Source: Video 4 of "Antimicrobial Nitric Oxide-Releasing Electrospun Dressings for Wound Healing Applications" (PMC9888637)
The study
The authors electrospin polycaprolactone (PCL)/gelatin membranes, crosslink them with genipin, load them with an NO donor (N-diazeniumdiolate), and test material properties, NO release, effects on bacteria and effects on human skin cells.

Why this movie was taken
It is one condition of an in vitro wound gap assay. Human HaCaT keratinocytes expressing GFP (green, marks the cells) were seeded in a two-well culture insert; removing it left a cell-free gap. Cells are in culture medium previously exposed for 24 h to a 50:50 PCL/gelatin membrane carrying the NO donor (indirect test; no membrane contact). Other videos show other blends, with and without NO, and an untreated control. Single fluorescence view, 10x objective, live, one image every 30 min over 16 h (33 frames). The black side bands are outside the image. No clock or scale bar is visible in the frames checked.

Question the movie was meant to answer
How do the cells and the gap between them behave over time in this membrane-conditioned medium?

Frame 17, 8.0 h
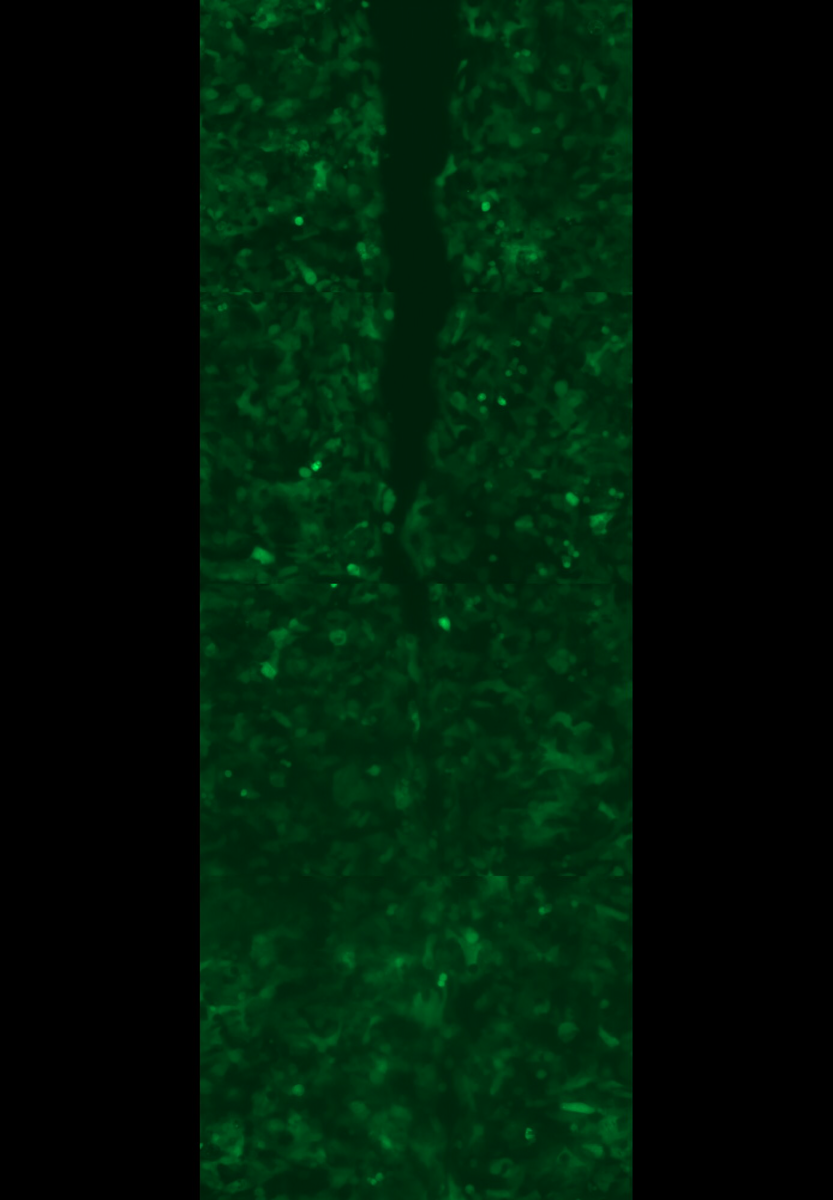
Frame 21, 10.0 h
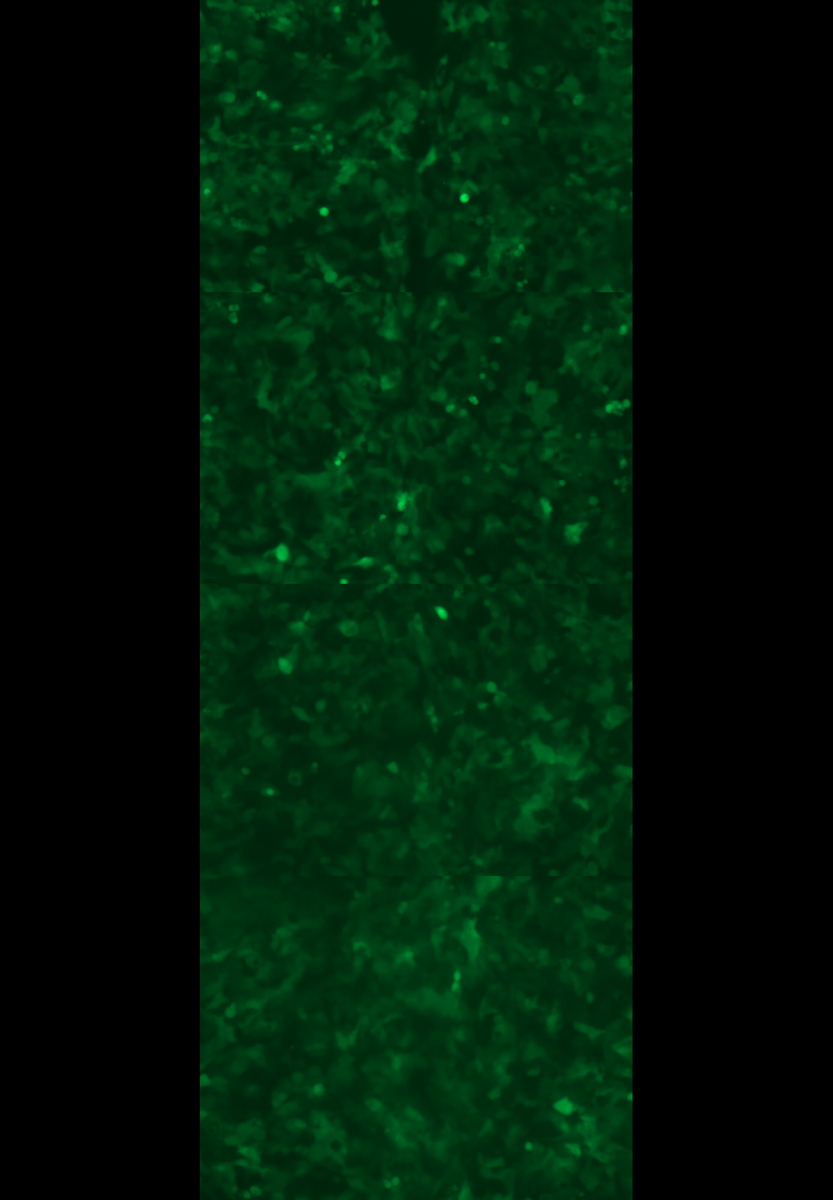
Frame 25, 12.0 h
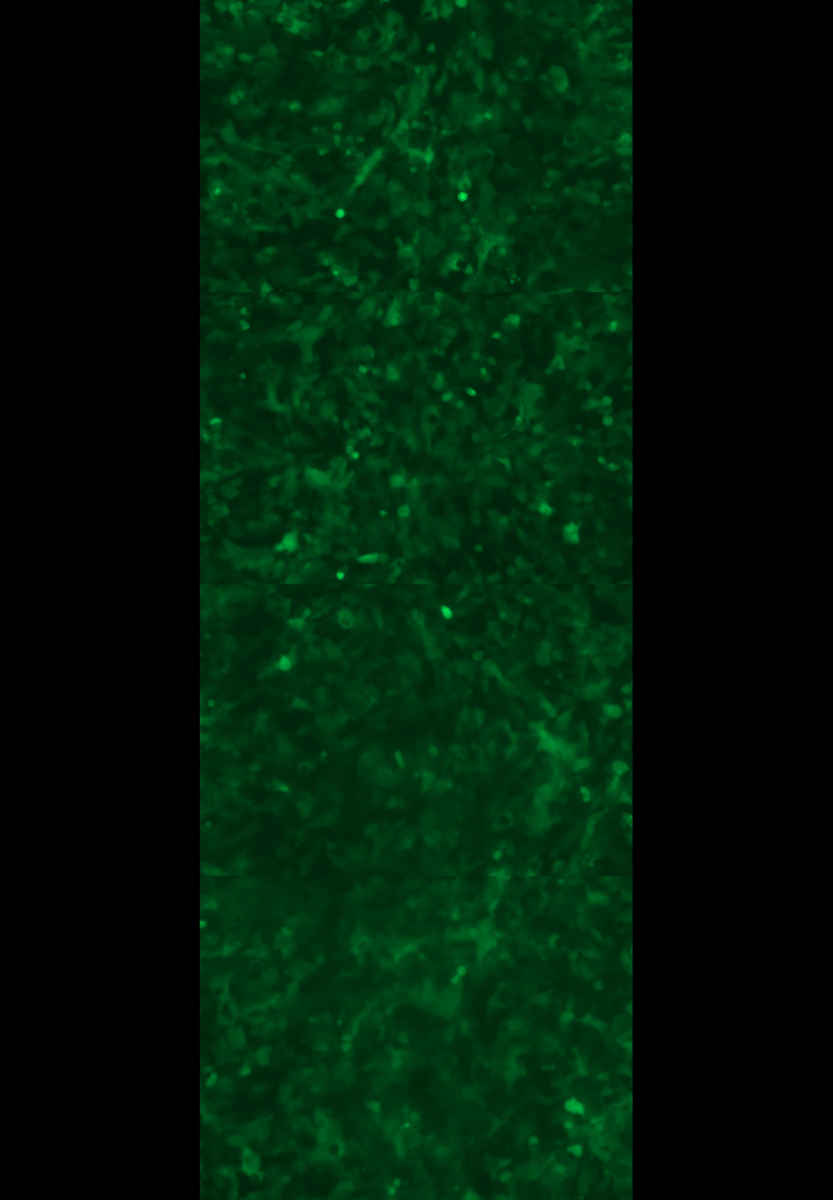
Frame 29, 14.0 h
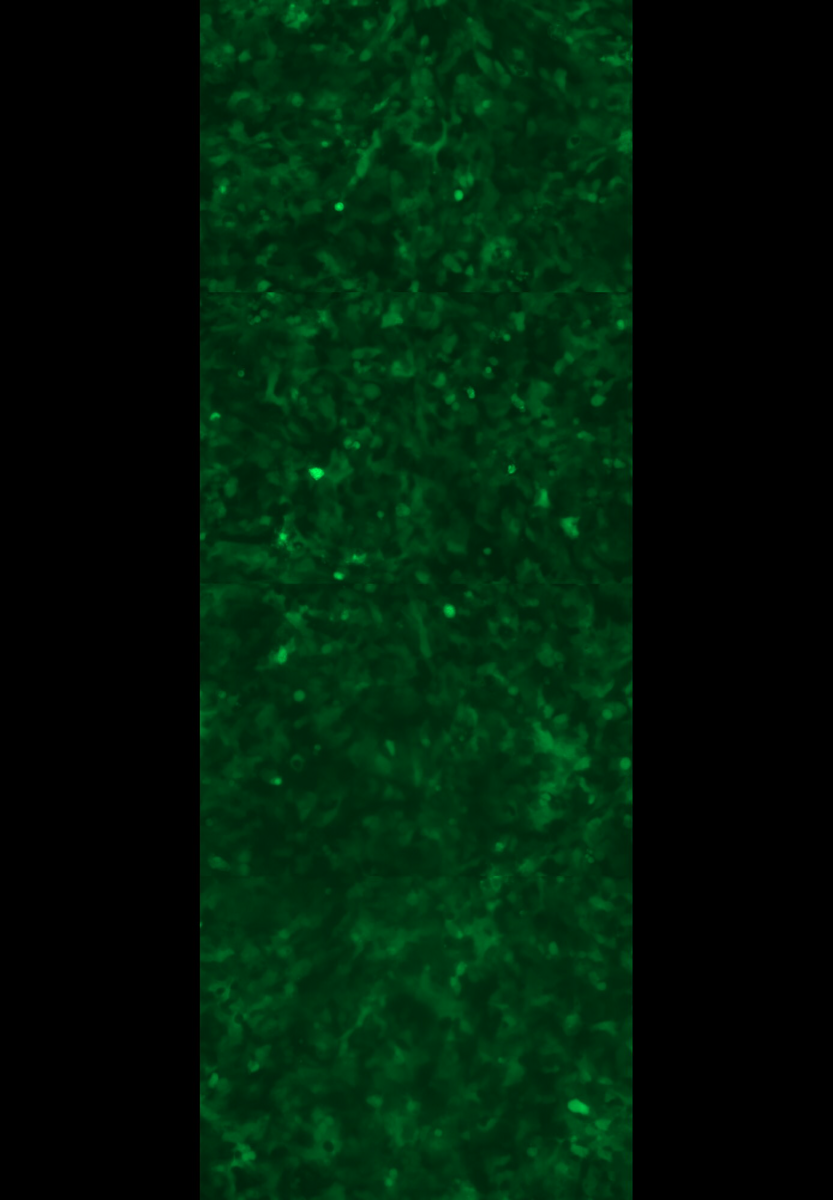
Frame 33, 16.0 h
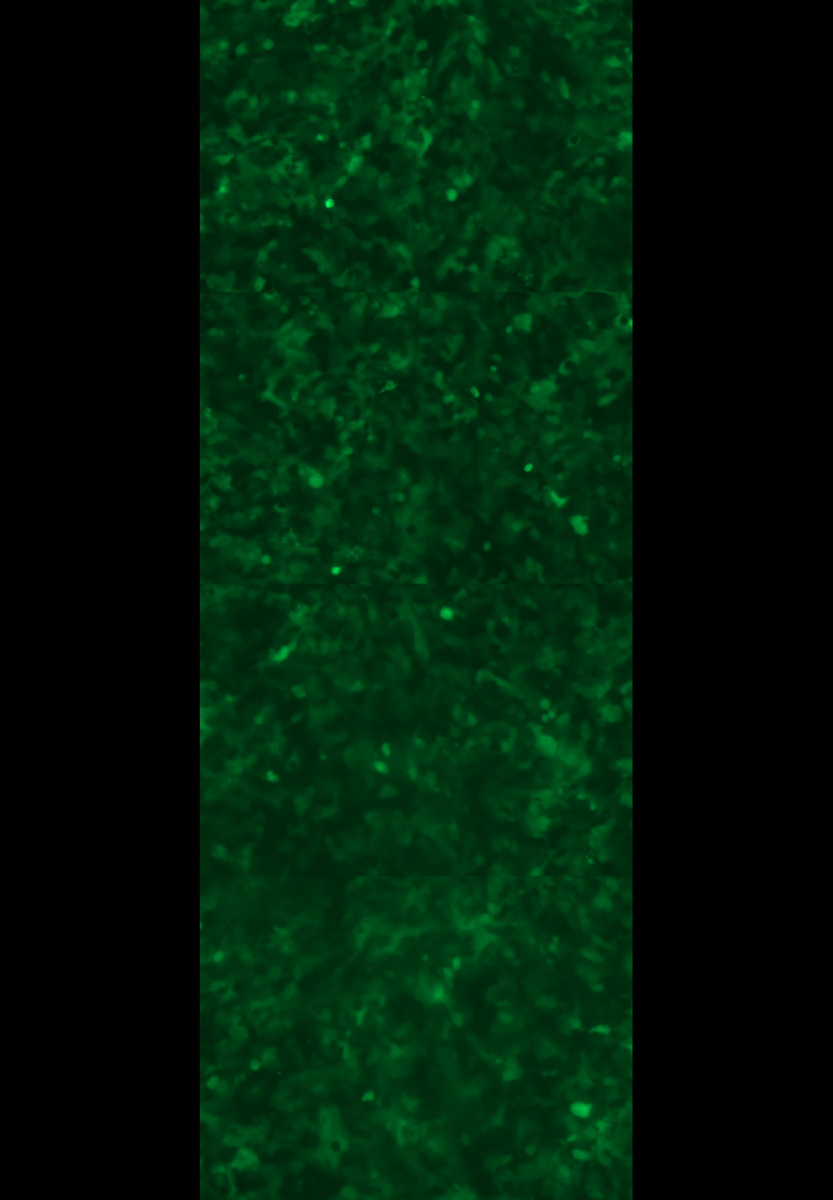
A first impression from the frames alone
Branched, multicellular GFP ridges build up after closure and persist. Seen: from about 9-10 h a bright elongated patch near the early-joined seam grows into a node with arms many cells long. The arms are clearest at 11-13.5 h and still faintly present at 16 h. A second patch in the neighbouring sheet starts as a diffuse bright area, moves gapward with the tissue and becomes a branched ridge by 10.5-11 h. The notes do not describe either one. Inference: colliding sheets may have piled up, folded or partly multilayered, or cells may have aligned along lines of tension meeting at a focus. Converging cells with high GFP expression, or a focus change over uneven tissue, could look the same.

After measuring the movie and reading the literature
Bright branched patches existed before the gap closed
Two bright branched patches noticed after two skin-cell sheets met are bright cell clusters already present in one sheet at the start and carried along with it; no build-up beyond ordinary seam brightening was measured.

The limits come first. The movie has no depth information, so layering, folding and tension cables are untested. Filters meant to pick out the arms failed their spike-in controls and are not used as evidence.

When the two keratinocyte sheets meet, a bright node with arms is visible at the early-joined seam and a second branched patch in the right-hand sheet. Both last to 16 h. The claim is that they build up after closure. For the bright cores this fails in 2 of 2 patches. Both already lie in the right-hand sheet in frame 1, the second already star-shaped, and they ride inward with the tissue; flow tracks return to within 2 px. Peak contrast falls from about 2.4 to 1.9 at the node and stays near 2.3 in the second patch. Carried bright patches are the rule: 8 of 10 trackable patches here and 48 of 53 in five other movies already had at least 80% of their later contrast at 4 h.

The arms were tested another way. Three were traced at 13.5 h and followed back. All 3 have ordinary contrast (1.33-1.37; median control path 1.32), and none gained more than the typical control path (0.00, 0.13 and 0.03 against 0.14). The branched outline may come from ordinary bright strings being placed next to the cluster when the sheets met (inference). Blur in the lower fields and a stitching line at one arm may also make it look smoother.

Some measurements go the other way. Diffuse GFP round the node rises 1.23-fold between 4 and 11.5 h, and 1.22-fold at its lower arm, at the edge of chance; it does not rise round the second patch. Flow at the node converges around closure. No other movie shows so diffuse an armed node by eye. However, near-seam points brighten this much in all six movies (95th percentile 1.26-1.36), so seam crowding or spreading suffices (inference). Slight stacking at the node stays possible.

The source paper measures closure only and finds no difference between conditions; Figure 11 shows the second patch without comment in the passages read, and the supplement text has nothing on this assay. The nearest opened paper, on colliding MDCK sheets, measures boundary motion, not bright patches. Nothing established here is new.

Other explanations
1) Collision pile-up, fold or local multilayering as main cause: 0.08. For: diffuse rise at A and A2, convergence, node sits at an early contact. Against: clusters precede contact; peak contrast falls; gain at A (1.23 f9-f24; 1.23 at f27 and 1.27 at f30 on the same base) is at or below the near-seam 95th percentile of f9-f28 ratios in each movie (1.26-1.36; frame windows differ slightly). Against main's own far-from-seam points (95% 1.09) A is high, so this is a seam effect, not noise. 2) Focus, shading or stitching as sole cause: 0.04. For: blurred lower fields, seam at row 875. Against: patches move with tissue; average shading of other movies is 0.98 and 1.01 at A's positions, but 0.96 and 1.07 at A2's, which could give about half of A2's rise. 3) Cell alignment along tension lines: 0.03; cell orientation and force not measured.

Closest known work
Nearest opened: PMC9276766 (passages): MDCK sheets collide, symmetric ones fuse at the midline, denser ones displace sparser ones. Same: two epithelial sheets meeting; differs: boundary motion and density are measured, not bright patches. PMC10092640 (opened, abstract and introduction): 3D architecture varies greatly across cultured regions and correlates with density. Same: uneven culture; differs: 3D, no gap. PMC13768340 (opened, passages): multilayers nucleate at dispersed sites in MDCK; migration-driven overcrowding named as a possible cause in its discussion. Differs: z-resolved, no seam. Left as new: nothing established; only an unmeasured possibility of slight thickening at node A.

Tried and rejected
Ridge filters: a check (percentile threshold, extra blur on other movies; main's lower half 233 px at f9, 167 at f25, but no spike-in control), a check (percolated over the whole image, unusable), a check (failed spike-in): all dropped as evidence. Skeletons through A (150 px at f6, 28 at f24) dropped for the same reason. Divergence versus brightness: correlation +0.15, wrong sign for compression; the same measure does detect gap closure (-18% at A2 in one frame). Coarse-pattern persistence f25-f33: main's lower half is the highest (0.67; others 0.09-0.54), but that tissue was almost still, so not specific. A check gave no output and a check a syntax error; both replaced.

